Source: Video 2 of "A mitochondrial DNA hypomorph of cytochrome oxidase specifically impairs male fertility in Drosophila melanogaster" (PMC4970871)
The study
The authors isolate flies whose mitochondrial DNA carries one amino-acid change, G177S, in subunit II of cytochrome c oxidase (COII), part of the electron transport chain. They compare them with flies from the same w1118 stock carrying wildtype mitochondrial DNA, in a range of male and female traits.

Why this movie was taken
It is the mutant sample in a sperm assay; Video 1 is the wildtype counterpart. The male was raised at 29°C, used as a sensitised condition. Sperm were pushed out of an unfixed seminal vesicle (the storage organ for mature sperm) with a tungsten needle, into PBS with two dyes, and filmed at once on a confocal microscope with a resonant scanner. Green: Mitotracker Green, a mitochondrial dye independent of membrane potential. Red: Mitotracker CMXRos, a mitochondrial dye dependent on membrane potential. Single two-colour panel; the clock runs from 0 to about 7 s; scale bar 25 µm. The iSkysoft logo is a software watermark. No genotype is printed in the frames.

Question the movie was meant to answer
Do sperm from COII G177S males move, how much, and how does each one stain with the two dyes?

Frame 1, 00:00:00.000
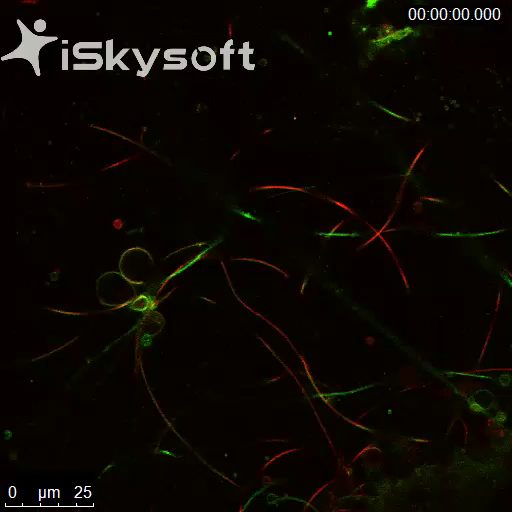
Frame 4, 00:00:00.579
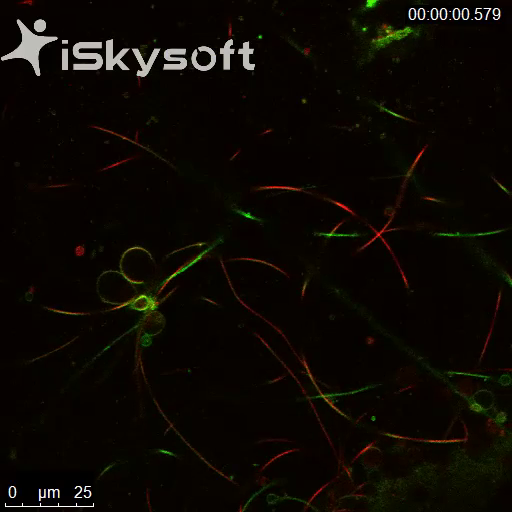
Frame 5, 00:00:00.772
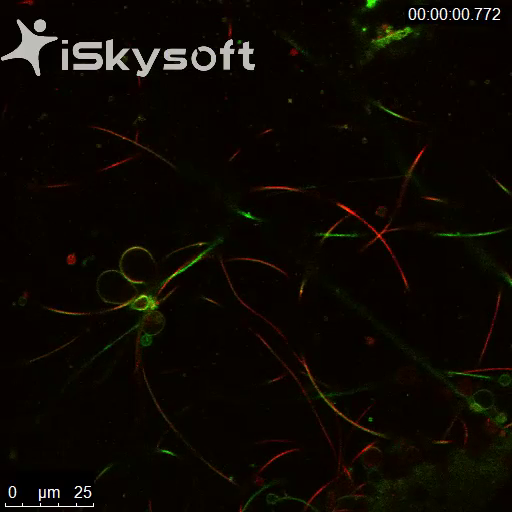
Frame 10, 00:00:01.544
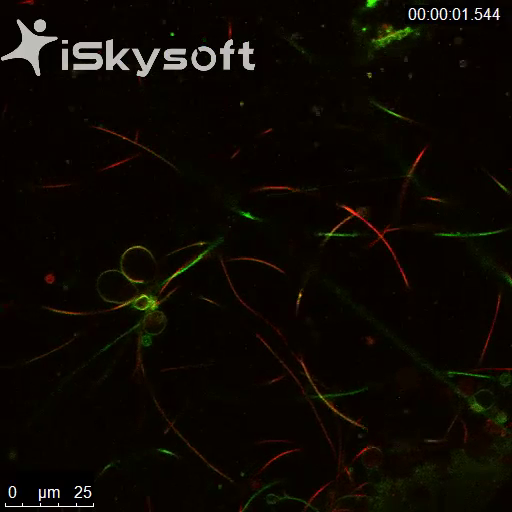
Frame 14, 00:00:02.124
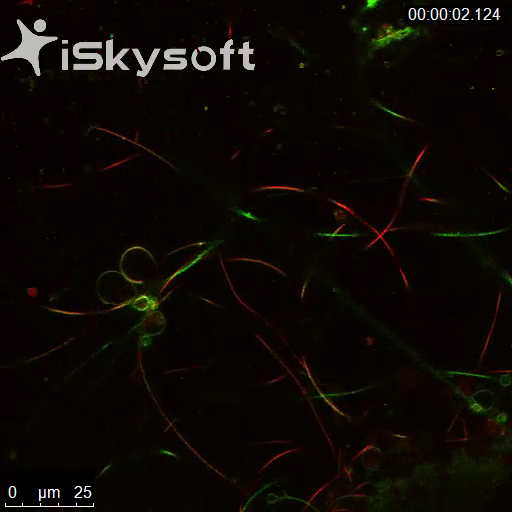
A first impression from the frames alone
CMXRos-rich tails carry almost no Mitotracker Green, although that dye is meant to mark mitochondria at any potential. Seen: the crossing pair and several other tails look almost purely CMXRos, while other tails are almost purely Mitotracker Green. If Mitotracker Green were independent of potential, polarised tails should show both dyes. Established: both dyes can react with mitochondrial thiols, and energy transfer from the shorter-wavelength dye to the longer-wavelength one is possible when they share a compartment. Inference: competition, quenching, dye exclusion or display scaling may make the stains look more exclusive than the biology is. This affects any reading of CMXRos-poor tails as low-potential cells.

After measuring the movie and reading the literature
Red-stained fly sperm often lack green mitochondrial stain
Some fly sperm tails that take up the voltage-sensing red dye show almost none of the supposedly voltage-independent green dye while others show both, in mutant, wild-type and rescued samples alike; why this happens was not tested.

What decides the cause cannot be run here: single-dye samples, reversed loading, acceptor bleaching, an uncoupler and raw channels. The staining mismatch is seen; its mechanism is untested.

A dye that labels mitochondria at any voltage should light every sperm tail, and energised tails should then be both red and green. The first reader saw tails that were almost only red. This holds for part of them. In Video 2, 6 of 8 traced CMXRos-rich segments (5 of 7 tails) have green no higher than the empty blue channel, while 6 of 6 traced MTG-rich segments carry 132-325 units above it. The other 2 of 8, including one of the two crossing tails, keep green, and the beating tail has plenty of both. Over the field 71 of 298 segment measurements are CMXRos-only, 37 of 298 MTG-only and 190 intermediate; without the blue correction the CMXRos-only count (below 0.15) is 31 of 298. Of the brightest red quarter, 29 of 75 are green-free but 26 of 75 have more than 30% green. These repeat the same tails in four frames.

Video compression did not delete ample green: synthetic red lines with 9-25% green come back almost unchanged. Green below about 10% of red, or below an unknown display offset, could be hidden.

The pattern is not specific to the mutant. It appears in 2 of 2 other movies, 161 of 454 segments in wild type and 61 of 251 in suppressor (weak there: 7 of 251 uncorrected). The paper's separate-channel stills include similar tails.

The paper already states the empirical half: MTG preferentially stains immotile sperm, CMXRos motile sperm. The passages found do not ask why a potential-independent dye would do so. The likeliest reason is that MTG signal depends on cell state. In HeLa cells it rises with an uncoupler and with peroxide, although it also rises with starvation, which is the wrong direction for this account. Competition or energy transfer during co-loading at 1 µM may contribute. Against strict competition, the two signals are at most weakly anticorrelated (rho 0.07, -0.31, -0.27).

Colour did not map onto motion as the labels say. Moving segments were 5 of 71 CMXRos-only and 1 of 37 MTG-only in Video 2, and 65 of 161 against 10 of 18 in Video 1. The motion measure is crude and there is one movie per genotype.

So the caution is reasonable: a sperm's red-to-green balance alone should not be read as potential per unit of mitochondria. But the staining difference is largely in the source, and the dye caveat is of a known kind.

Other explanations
1. Real difference in sperm state, as the authors say: MTG marks immotile, CMXRos motile sperm (about 20%). For: stated in text and legends. Against: in Video 2 moving segments are 5 of 71 CMXRos-only and 1 of 37 MTG-only; in Video 1 65 of 161 and 10 of 18. CMXRos-only tails are not the more motile class in either. Caveat: a crude persistence measure, few MTG-only tails, no out-of-plane motion. This rival does not explain why a potential-independent dye would miss motile sperm.
2. Display offset, look-up table or codec makes the stains look exclusive (about 15% as whole cause, likely a contributor). For: exported RGB with unknown offset; counts fall from 71 to 31 of 298 without blue correction. Against: synthetic lines keep 9-25% green; red and green tails share one field and gain; stills agree.
3. Uneven dye access during extrusion (about 10%). For: in Figs 8A and 10E many CMXRos-only tails lie away from the sperm mass, MTG-positive ones within it. Against: in Video 2 red and green tails cross at the same place. Untested.
4. Bleed-through cannot remove green; it could only add red to green tails.

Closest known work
Nearest: PMC4811937 (passages opened). HeLa, single dye, flow cytometry: MTG changes with potential and ROS (up with starvation, up with CCCP, up with peroxide). Same: MTG is not a state-independent mass marker. Differs: not sperm, not co-loaded, and the starvation result runs opposite.
PMC12213397 (passages opened): cites reports that potential and redox may influence MTG (Keij 2000, not opened) and shows efflux pumps skew MTG in T cells.
PMC7289760 (passages opened): recommends MTG with MitoTracker Red together in macrophages and treats MTG as potential-independent.
PMC9460511 (passages opened): bound MTG is retained after CCCP in hepatocytes.
PMC10627182 (passages opened): MTG coincides with a potential-dependent far-red dye (r 0.93) in cardiomyocytes.
PMC4970871, source (passages opened).
MTG quenching by red potential dyes in hepatocytes is recalled only; searches did not retrieve it.
Left as new: only the per-tail count of mismatch in fly sperm.

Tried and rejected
A first motion/colour script gave no output; replaced by a four-time-point version and recounted per segment. Raw G fraction gives a smaller green-free class because grey compression residue adds green; blue used as internal null over-corrects slightly, so both counts are given. Green recovery during red bleaching: no consistent bleaching in 7 s, uninformative. Strong R-G anticorrelation: not found. CMXRos-only tails as the motile class: not found.

